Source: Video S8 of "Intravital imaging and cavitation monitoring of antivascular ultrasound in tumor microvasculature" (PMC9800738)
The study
The authors implant human FaDu squamous carcinoma cells in a dorsal skinfold window chamber in nude mice. 7-9 days later they inject Definity microbubbles into the tail vein of the anaesthetised mouse, expose the tissue to focused ultrasound, and watch the vessels by multiphoton microscopy while recording acoustic emissions.

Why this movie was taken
It is a single-plane time scan of tumour tissue treated at 2 MPa peak negative pressure. Ultrasound (about 1.05 MHz) starts 10 s after microbubble injection: 5 ms pulses, one every 10 s, for 3 min. Its exact start on the printed clock is not stated. Red is 2 MDa TMR-dextran injected into the blood; red blood cells appear as dark voids in it. Green is GFP in the tumour cells. The plane is 30-75 µm deep. One panel, 277 frames, about 1.09 s apart, printed clock 0 to about 299 s. Scale bar 100 µm.

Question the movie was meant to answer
What happens, if anything, to the tumour vessels, their blood flow and the injected dye during and after the ultrasound exposure, and where and when?

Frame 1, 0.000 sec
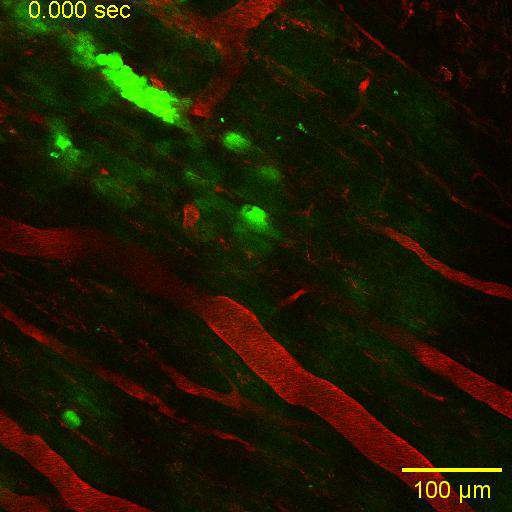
The blood vessels here feed a young human FaDu tumour growing in mouse skin. Endothelium, thinly supported in many tumour vessels, holds plasma and red cells inside the lumen while small solutes pass to the tissue. A 2 MDa dextran is too large to cross an intact wall readily, so the labelled plasma maps perfused lumens, and dye outside them would report a breach. The experiment will drive circulating microbubbles with ultrasound. Their oscillation or collapse can strain the endothelium, and the question is whether vessels leak, constrict or stop flowing, and which ones do so first.

At this point the vessels look intact and perfused. Dextran fills a trunk about 37 µm wide, several narrower, roughly parallel vessels and fine capillary segments, with sharp margins and dark tissue beside them. Fine oblique streaks in the larger lumens fit red cells moving during the scan, so blood is probably flowing, though one frame gives neither speed nor direction. The trunk fades partway along, most likely because it dips out of the optical plane rather than because it is blocked. GFP-positive tumour cells form one elongated cluster and scattered single cells or small groups, mostly between the vessels. I see no sign of ultrasound injury, so this serves as the baseline.

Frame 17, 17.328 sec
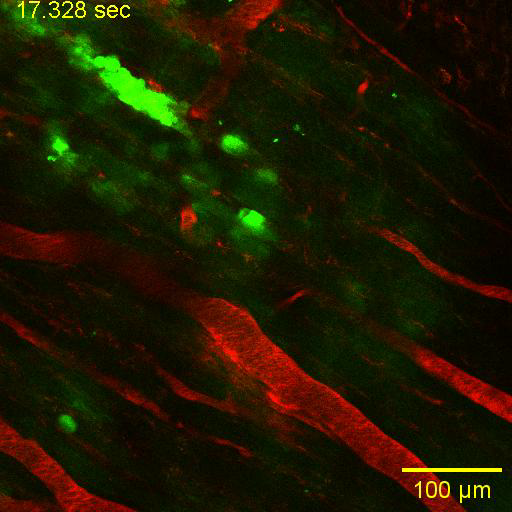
The large trunk has begun to leak: its wall is sharp and unbroken through 14 s, and 2 MDa dextran is outside it by 15.2 s. Dye lies in bright patches along one flank, two of them about 75 µm apart, with a fainter haze spreading some tens of µm toward the neighbouring narrow vessel. Dextran this large probably needs real gaps or tears, and such an abrupt onset fits a pulse making microbubbles strain or puncture the endothelium. In chick-embryo vessels, bubbles driven at similar pressures pass through the wall and leave holes that let red cells out (PMC10945333). Pressure-driven plasma flow through the openings would carry dye outward faster than diffusion alone. The bright patches probably mark dye collecting against or within the wall.

The opposite flank and the other larger vessels keep clean margins, so the breach is local, but the effect on flow already reaches further. By 17 s the streaks of fast red cells are giving way to granular texture in the trunk and in its large neighbour, whose wall shows no leak, so blood is slowing in both. The lower-left vessel still has coarse streaks. The tissue shifts a few µm, so the dimming of the upper branching vessel is likelier to be a small focal change than altered perfusion.

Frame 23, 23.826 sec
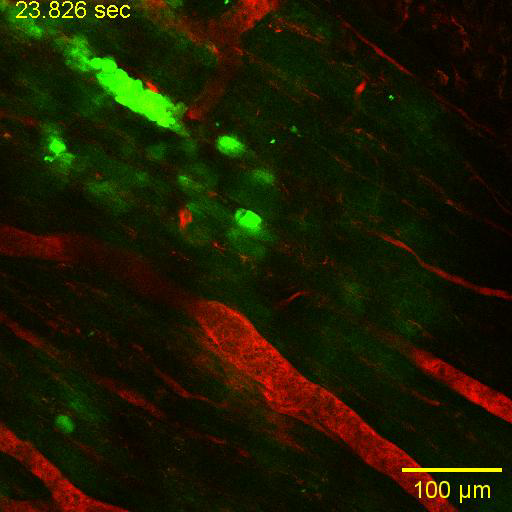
Blood is now slowing in every large vessel in view, not only in the leaking one. Streaks of fast red cells vanish from the trunk between about 15 and 18 s, from its neighbour by 17 s and from the lower-left vessel by 18 s, leaving coarser dark mottling in each. Red cells moving slowly enough to be resolved as voids, perhaps clumping, would look like this. Losing flow within about three seconds in vessels with intact walls points to a shared cause, such as altered pressure or resistance in connected vessels, more than to the torn wall alone.

The slender vessel on the far side of the field narrows steadily, from roughly 10.5 to 7 µm between 15 and 21 s, and thin vessels beside the leak dim. Downfield of the leak, the trunk also slims, from about 37 to 31 µm. Constriction, or partial collapse as upstream pressure falls, could explain both; a small focal drift could add to the thinning. Narrowed feeding or draining vessels would raise resistance and slow the larger ones without blocking them.

The extravasated haze is strongest at 15-17 s and then fades rather than advancing, and the bright wall patches soften, so most of this dye probably escaped in an early burst, with little further leakage as flow falls.

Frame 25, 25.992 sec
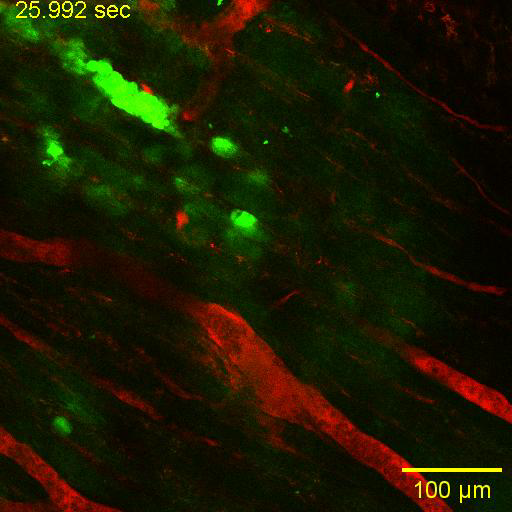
The already-injured trunk is struck again, and its wall deforms within about a second. The change falls between 23.8 and 24.9 s, 10 s after the first leak, which matches the pulse interval, so a second ultrasound pulse acting on bubbles still in this vessel is the likely trigger. Its downfield segment drops from roughly 31 to 22 µm wide, then partly re-expands to about 28 µm by 26 s. That is probably too fast for smooth-muscle constriction and fits passive recoil or pressure loss through the torn wall better.

Beside the old leak, the lumen loses its red-cell voids and holds smooth dextran with a frayed flank, where dye strands separate from the main column. Plasma is probably being driven toward or through the wall there, though brief fast flow blurring the cells could look the same. Voids persist at the trunk's other end, and the neighbouring large vessel keeps the coarse mottling of blood that has already slowed.

The same jolt moves the tissue unevenly, by about 5-14 µm toward the far side and a few µm elsewhere, and a far capillary sharpens, so focal change remains a caveat for the thin vessels.

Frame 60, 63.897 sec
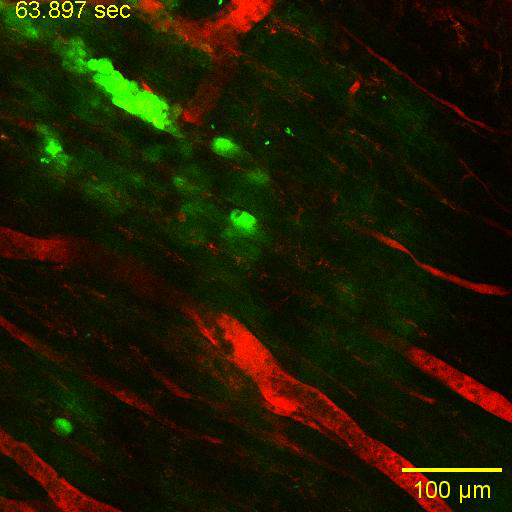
Blood has almost stopped in the injured trunk, and the vessel is probably plugging at its injury site. From about 30 s, red-cell voids hold their places in the lumen for tens of seconds. A dark, dye-free cleft forms along the leaking flank by about 32 s, then deepens and extends gradually until it separates a dextran strand from the main column. Because it stays put, it is more likely a wall-attached clot of platelets and red cells than passing blood, though a detached flap of wall or a bubble would also exclude dye.

Beside it, the trunk is about 33 µm wide, and its cell-free dextran persists and brightens, as does a pocket on the flank just downfield. This fits trapped plasma and weakens the fast-flow alternative.

The large neighbour has lost its steady direction. Its red-cell voids edge upfield until about 37 s, then creep back downfield by some 20 µm between 40 and 60 s, at only about 1 µm/s. Such sloshing suggests that the pressure difference driving this vessel has nearly vanished.

The outside haze fades and no new leak appears, so escape has probably nearly stopped. The slender far vessel stays narrow, at about 7 µm, with its contents nearly still. The upper branch brightens, which focal drift may explain.

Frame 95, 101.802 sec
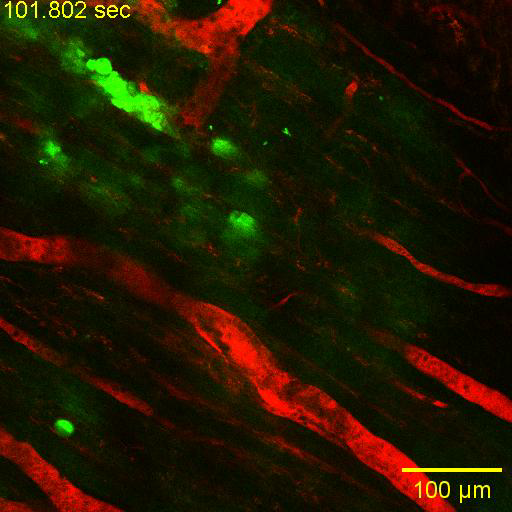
The injured trunk is partly re-opening rather than sealing. Another sudden but small tissue shift at 65 s, 50 s after the first leak and so on the same 10 s interval, leaves it still stalled. Then, between about 77 and 82 s, its lumen widens from roughly 25 to 30 µm downfield of the injury and red-cell voids that had stood still start to shift. Dextran fills in along the flank opposite the tear and, over the next 20 s, along the dim stretch leading to the far end of the trunk. Recovering pressure probably re-distends a slack vessel. However, a fine capillary sharpens nearby and the upper branch also broadens, so a focal shift may explain part of this.

The neighbour's blood creeps back upfield by roughly 10-15 µm near 80 s, so its flow is still without a settled direction. Round red-cell voids are resolved in the wide part of the upper branch, which means slow blood there too.

The dark cleft persists at the torn flank, but dextran now passes around it, so a wall-attached clot or flap obstructs only part of the lumen. Just downfield, coarse dark patches gather beside the bright plasma pocket, probably clumped red cells or platelets.

No fresh leak appears, and the old haze stays faint despite the wider lumen, suggesting that the breach is largely closed.

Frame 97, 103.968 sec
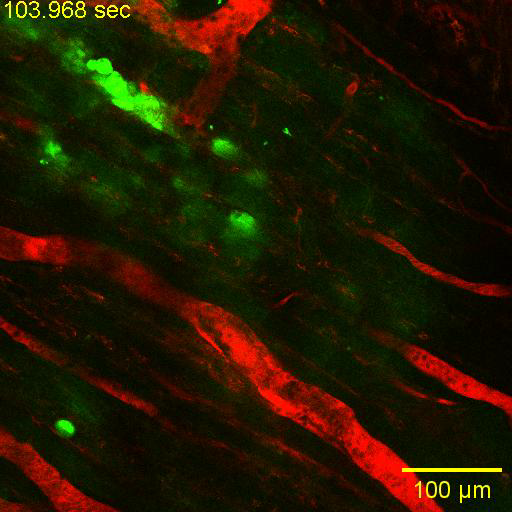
A sudden jolt is moving the tissue again, and this frame catches only its start. Between 102.9 and 104.0 s the tumour cells, the upper vessels and most of the trunk keep their places to within about half a micrometre, while the trunk and its large neighbour look pushed apart near the edge of the field. The trunk kinks abruptly downfield of its tear, and the neighbour bows the other way and seems to thin. Because only the part scanned last is displaced, the kink and the squeeze are probably the tissue moving during the scan rather than a force between the two vessels or active constriction.

The timing points to the exposure. Sudden shifts came at about 15, 25 and 65 s, and this one falls near 105 s, all on one 10 s interval like the pulses. A bubble responding to the pulse, inside or below the plane, could jerk the tissue; a breath or gasp could do so too, but would have to match that rhythm by chance.

Dextran stays inside both vessels, so no new leak is visible, and resolvable red-cell voids suggest that blood in the neighbour is still slow.

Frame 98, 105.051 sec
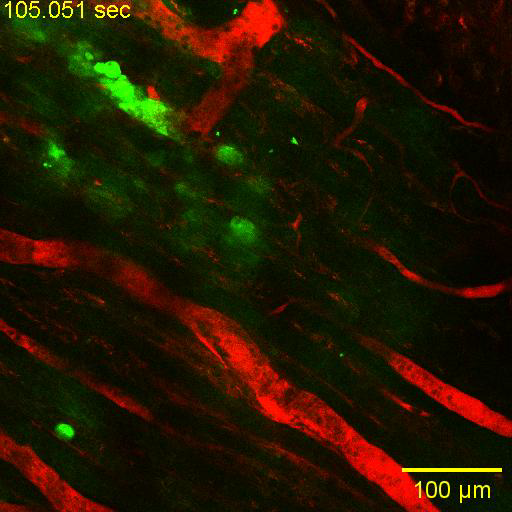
The jolt has now carried the whole field, and the tissue is at its most displaced. Compared with the moment before, the tissue around the large neighbour sits roughly 10-20 µm away, that around the trunk's downfield end about 9 µm, the tumour cells about 6 µm and the lower-left tissue about 3 µm. The trunk's kink and the neighbour's bow are gone because the tissue around them has moved as well, so neither vessel was squeezed by the other. The gradient, largest toward the far side, suggests that the force arose near or beyond that edge of the field.

Capillary loops appear in the far tissue as the slender vessel there dims midway, so the tissue probably also tilted through the focal plane; these are not newly perfused vessels. An ultrasound pulse acting on bubbles near that side could do this, and a breath or gasp remains possible.

The neighbour is about 22 µm wide and still carries resolvable red-cell voids, consistent with slow blood. The trunk keeps its cleft at the torn flank, and I see no new leak.

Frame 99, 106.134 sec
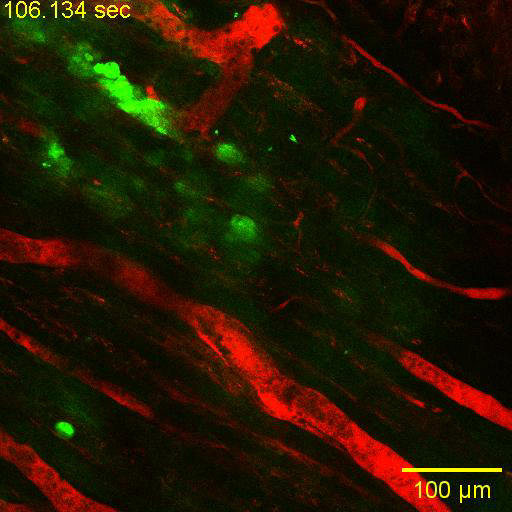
The tissue is relaxing after the jolt, roughly halving its displacement within about a second. Next to the field edge, the large neighbour and the tissue around it recoil by about 10-12 µm and the trunk's downfield segment by about 5 µm, while tumour cells, upper vessels and the lower-left tissue move back only about 1-3 µm. Each region recovers in proportion to how far it was carried, and the neighbour keeps its width near 22 µm, so elastic tissue is probably pulling the vessels back; a bubble or fluid pushing them apart fits poorly. The recovery is not complete, and the far capillary loops remain visible, so the plane now cuts slightly different tissue.

Blood still looks slow in both vessels. Rounded red-cell voids are resolved in the neighbour and clearer in the trunk downfield of its tear, where motion during the previous scan had smeared them. A row of dark voids lines the torn flank, perhaps red cells held near the wall. The cleft persists and no fresh dextran escapes, so the movement did not visibly reopen the breach.

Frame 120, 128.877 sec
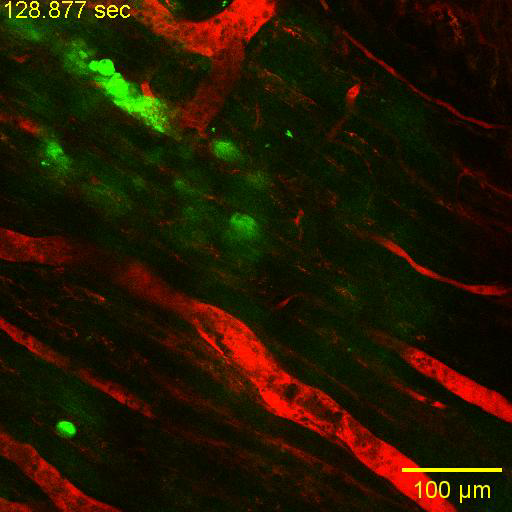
Blood in the injured trunk is close to stasis, and its red cells are probably clumping and separating from plasma. Just downfield of the bright plasma pocket, fine mottling coarsens over about 20 s into large dark patches, some wider than a single red cell. By 117 s these end at a sharp border with smooth, cell-poor dextran. Cells then appear beyond that border by about 125 s, leaving an oblique dextran strand between two dark zones, so blood is probably still creeping along. Fast flow would sweep such a pattern away, so the wider lumen seen earlier did not restore brisk flow. Platelets may join these clumps, but dextran exclusion cannot distinguish them from red cells.

The large neighbour still has resolvable voids, consistent with slow flow there too. The trunk's cleft persists and no fresh dextran escapes, although more pulses may have fallen in this interval. The slender far vessel thins and the trunk's dim stretch fades again, but a small focal shift could explain both.

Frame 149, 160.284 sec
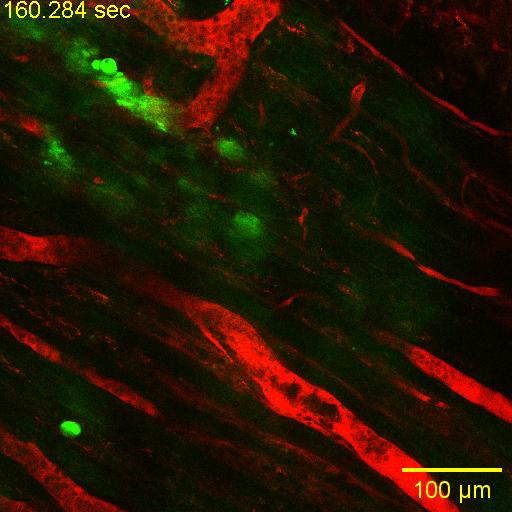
Red cells in the injured trunk have clumped into aggregates that now barely move. Just downfield of the bright plasma pocket, the same large dark patches hold their place for about 30 s, while the dextran around them becomes smoother and the patches more sharply bounded. My earlier "still creeping along" therefore fails for these clumps, which are probably stuck to the wall or to each other; platelets may help bind them. Beyond them, the dextran band separating the two cell-rich zones persists and broadens by 160 s, so some plasma and cells may still shift. The large neighbour's voids are almost stationary too.

The slender far vessel shows how little drives flow here. A dark void that spans its lumen creeps roughly 70 µm toward the tumour-cell side between about 129 and 160 s, reaching about 4 µm/s near 137 s, then slows and lodges where the vessel is pinched. It is probably a red cell or a small stack of them, stuck in a vessel now only 6 µm wide.

The upper branch carries slow blood as well: round red-cell voids, already resolved in its wide part, now show along its narrower limb too. The limb's brightening, alongside newly visible far capillaries, points to a focal shift that revealed the slow flow there rather than marking its onset. The dextran strand at the trunk's torn flank remains, with no fresh leak there.

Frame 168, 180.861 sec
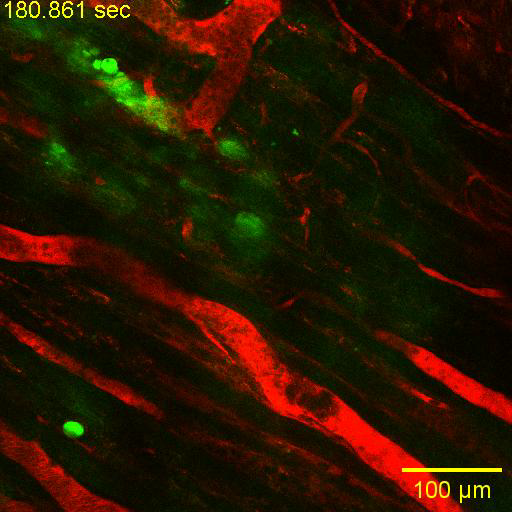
Blood is moving again around a clot that stays fixed in the injured trunk. The change is abrupt: between about 163.5 and 165.7 s the cell-rich zone that had stood beyond the aggregate is swept away and replaced by smoother dextran. Red-cell voids then come and go within seconds, and by 178-181 s the lumen beyond is mostly smooth. That could be faster flow or cell-poor plasma held beyond a partial plug. The aggregate itself holds its place, its separate dark patches drawing together into a more compact, rounded mass, as red cells bound by platelets or fibrin might.

Other vessels support faster flow. The lower-left vessel regains fine oblique streaks at about 168-170 s, like those at baseline. The neighbour's voids, nearly still until about 170 s, start to change from frame to frame, and the upper branch's voids smear. The slender far vessel is the exception, still about 6 µm wide with its dark void lodged.

A faint, diffuse patch of dextran has appeared in the far corner, outside any lumen. It could be the start of a second leak or deeper tissue coming into focus. The torn flank keeps its dextran strand, with no fresh leak there.

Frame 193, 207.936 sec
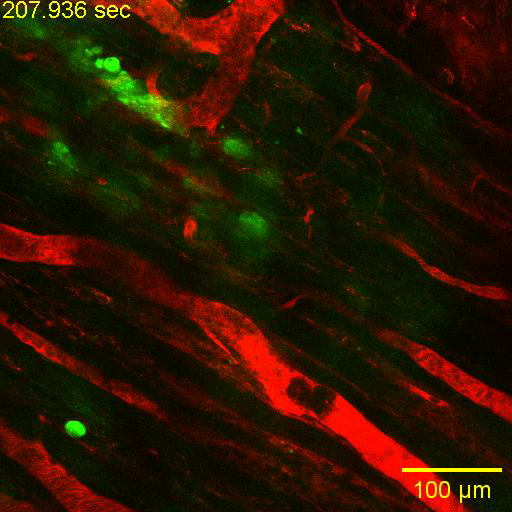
Dextran is now leaking into tissue far from the first breach. From about 185 s diffuse dye builds steadily in the far corner and along the strands between the tumour cells, roughly doubling in both places by 208 s. It spreads without vessel borders. The plane has been drifting since well before this, as fading tumour cells show, yet the tissue stayed dark until now, so drift alone fits poorly; leaking vessels just outside the plane or field are likelier.

Flow meanwhile returns to several vessels. The slender far vessel frees its lodged void at about 186 s, carries changing red-cell texture and widens from 6 to 8.5 µm. The large neighbour's smooth plasma gives way to red-cell-filled blood with oblique streaks from about 190 s. The sudden tissue shifts seen every 10 s are no longer visible after about 186 s, so ultrasound has probably ended, perhaps allowing recovery. Restored pressure may also be what drives plasma out through walls that were already damaged.

The injured trunk is almost plugged. Its fixed aggregate condenses into two rounded, sharply bounded lobes, about 50 µm long together, leaving only a thin dextran path along one flank. Gas pockets would also exclude dye, but the gradual origin from mottled clumps favours red cells compacted by platelets or fibrin. Dextran on both sides is bright and almost cell-free, like trapped plasma. The torn flank itself shows no fresh leak.

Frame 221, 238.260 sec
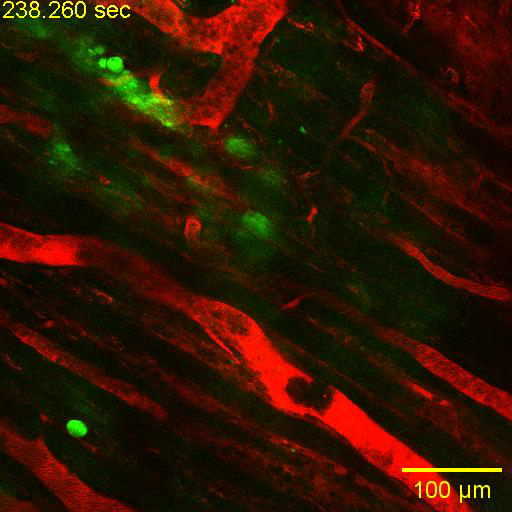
Leakage away from the trunk is spreading. Diffuse dextran in the far corner, among the tumour cells and along the strands near the far capillary loops keeps brightening, and near the loops it roughly doubles. In places it outlines dark, round, unlabelled cells, so the dye lies between cells rather than in lumens. Vessels outside the plane are the probable source; slow focal drift contributes to what comes into view but does not explain such a continuous rise.

The clot in the injured trunk holds and compacts. Its two lobes lose the dextran line between them by about 228 s and form one dark mass with a ragged downfield edge, as red cells and platelets drawn together by fibrin might. Bright, cell-free plasma persists on both sides, with only a thin dextran path past the mass. Upfield, beside the cleft, red-cell voids coarsen, suggesting that cells are clumping in slow blood there too.

The trunk's far end is not static: red-cell-filled blood occupies it from about 213 to 228 s, then bright, smooth plasma replaces it by 238 s. Blood there is probably creeping or reversing, perhaps with a side-branch outlet. The upper branch shows rounded voids again, so its flow has probably slowed, whereas the large neighbour and lower-left vessel keep fine streaks. The slender far vessel widens further, to about 11 µm, its starting size. No fresh leak appears at the torn flank.

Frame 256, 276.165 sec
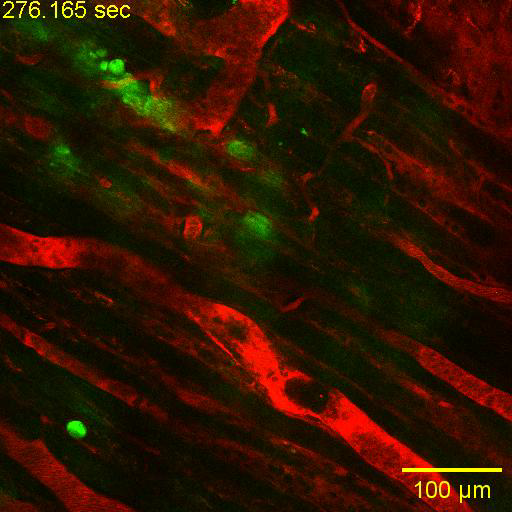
Leakage continues in the far tissue while the injured trunk stays obstructed. Dextran in the far corner rises by a further 40 per cent or so and now surrounds round, dark cells as far as the long thin vessel that borders it. Among the tumour cells the rise has nearly levelled off, as if escape there is slowing or dye inside and outside is evening out.

In the trunk, blood surges briefly at about 242-244 s: within a second or two red cells appear on both sides of the clot in plasma that had been clear. This falls well after the expected end of the exposure, so returning pressure is a likelier cause than a pulse. The plasma beyond the clot is therefore not fully trapped, as I suggested earlier. Most of these voids clear by 251 s, leaving a dark, red-cell-filled patch farther along. The narrow path past the mass, or a side branch, probably allows this exchange.

The clot does not move, and it is probably recruiting cells on its upfield face. Small voids about the size of single cells cluster against it by 276 s, notching the dextran column along the flank opposite the tear. Red cells piling up in slow blood would look like this; leukocytes cannot be distinguished by dye exclusion. The slender far vessel reaches about 12 µm and the lower-left vessel keeps fine streaks. The torn flank shows no fresh leak.

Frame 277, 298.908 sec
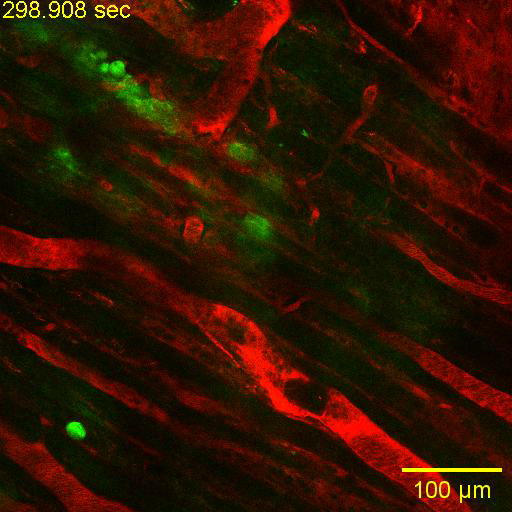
The injured trunk ends the movie still partly blocked, with the obstruction growing upfield while some blood moves beyond it. The clot keeps its place, and the dextran path past it narrows to a thin line. On its upfield side, dark patches beside the cleft merge into a larger void, and the dextran column becomes ragged along the flank opposite the tear, as red cells, probably with platelets, accumulate in slow blood.

Downfield, the plasma's dark patch gives way to red-cell-filled blood with fine oblique streaks, resembling moving blood at baseline. With so narrow a path past the clot, a side branch probably supplies much of this, though none is visible. Smooth plasma at the trunk's far end also refills with finely mottled blood.

The large neighbour, slender vessel and lower-left vessel keep their streaks, and the narrow vessel beside the trunk stays perfused as its voids shift. The torn flank shows no fresh leak, but dextran is still rising slowly in the far corner, about five times brighter than at the start, and stays high among the tumour cells. A small tissue shift at 279-282 s, outside the exposure, shows that breathing or similar motion also moves this field. Within these five minutes, the exposure is thus followed by an early, brief leak with clotting in one trunk, a temporary slowing of all the larger vessels, and a later leak into tissue from vessels outside the plane, rather than by shutdown of the whole network.

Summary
Endothelium keeps 2 MDa dextran and red cells inside perfused vessels, so dye outside reports a breach and dark voids report cells. Blood initially streaks through intact lumens. At 15 s the large trunk leaks abruptly along one flank, probably because pulsed bubbles tear its wall. By 18 s blood slows in the trunk, its neighbour and the lower-left vessel alike, and the slender far vessel narrows by 21 s. At 25 s the trunk deforms; from about 30 s its blood stands almost still, while the neighbour's sloshes back and forth. The first haze fades as a dye-free cleft forms at the torn flank. A jolt at 104-106 s shifts the tissue without visible new leakage. From about 109 s, cells gather just downfield of the tear, stay fixed by 160 s and compact by 238 s into a probable red-cell and platelet clot. Flow returns elsewhere from about 168-190 s. From about 185 s dextran leaks into the far corner and between tumour cells, and keeps rising to the end.

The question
Largely answered. The trunk leaks early and locally (15 s), slows with the other large vessels (15-18 s), nearly stops (30-75 s) and becomes obstructed (160-299 s). Flow loses its direction in the neighbour (about 25-85 s). Other vessels recover: the lower-left by 170 s, the slender vessel from 186 s, the neighbour by 190 s. The network is not shut down. Dye escapes twice: a brief burst at the torn flank, which does not recur visibly, and a slow, larger leak in the far tissue from about 185 s. Sudden tissue shifts at 15, 25, 65 and 105 s fit 10 s pulses starting near 15 s, which would put the end of the exposure near 190 s. Exact pulse times, the source vessels of the late leak, clot composition and a no-ultrasound comparison are missing, so cause remains inferred.

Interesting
1. Slowing reaches unbroken vessels within about three seconds of the first leak. The slender vessel narrows from 10.5 to 7 µm, later to 6 µm, holds a lodged red-cell void from 160 s, then restarts at 186 s and widens to 12 µm by 259 s. This fits constriction during exposure, or lost pressure, that ends with it. Related work saw flow reversals around active bubbles, including up- and downstream (PMC10945333). Confidence is high for slowing, moderate for constriction, because focus drifts. Fast z-stacks, line-scan velocities and a vasodilator would test it.

2. The lasting clot forms some tens of µm from the leaking flank, beside bright, cell-poor plasma, after a minute of near-stasis. Wall damage may extend beyond the visible breach, or stasis there may favour aggregation. Platelet adhesion to exposed basement membrane is a proposed mechanism of vascular shutdown after such treatment (PMC10405856). I am fairly confident of a fixed obstruction, less of its makeup; gas or a wall flap remains possible. Platelet and fibrin labels, with platelet depletion, would test it.

3. The late leak starts as flow returns, so restored pressure may push plasma through walls damaged earlier. Confidence is good that dye is outside lumens, since it outlines round cells and rises steadily while other tissue stays dark, but low for the mechanism, because the source is out of view. Volumetric imaging with a sham control would separate delayed permeability from dye spreading in from outside the plane.

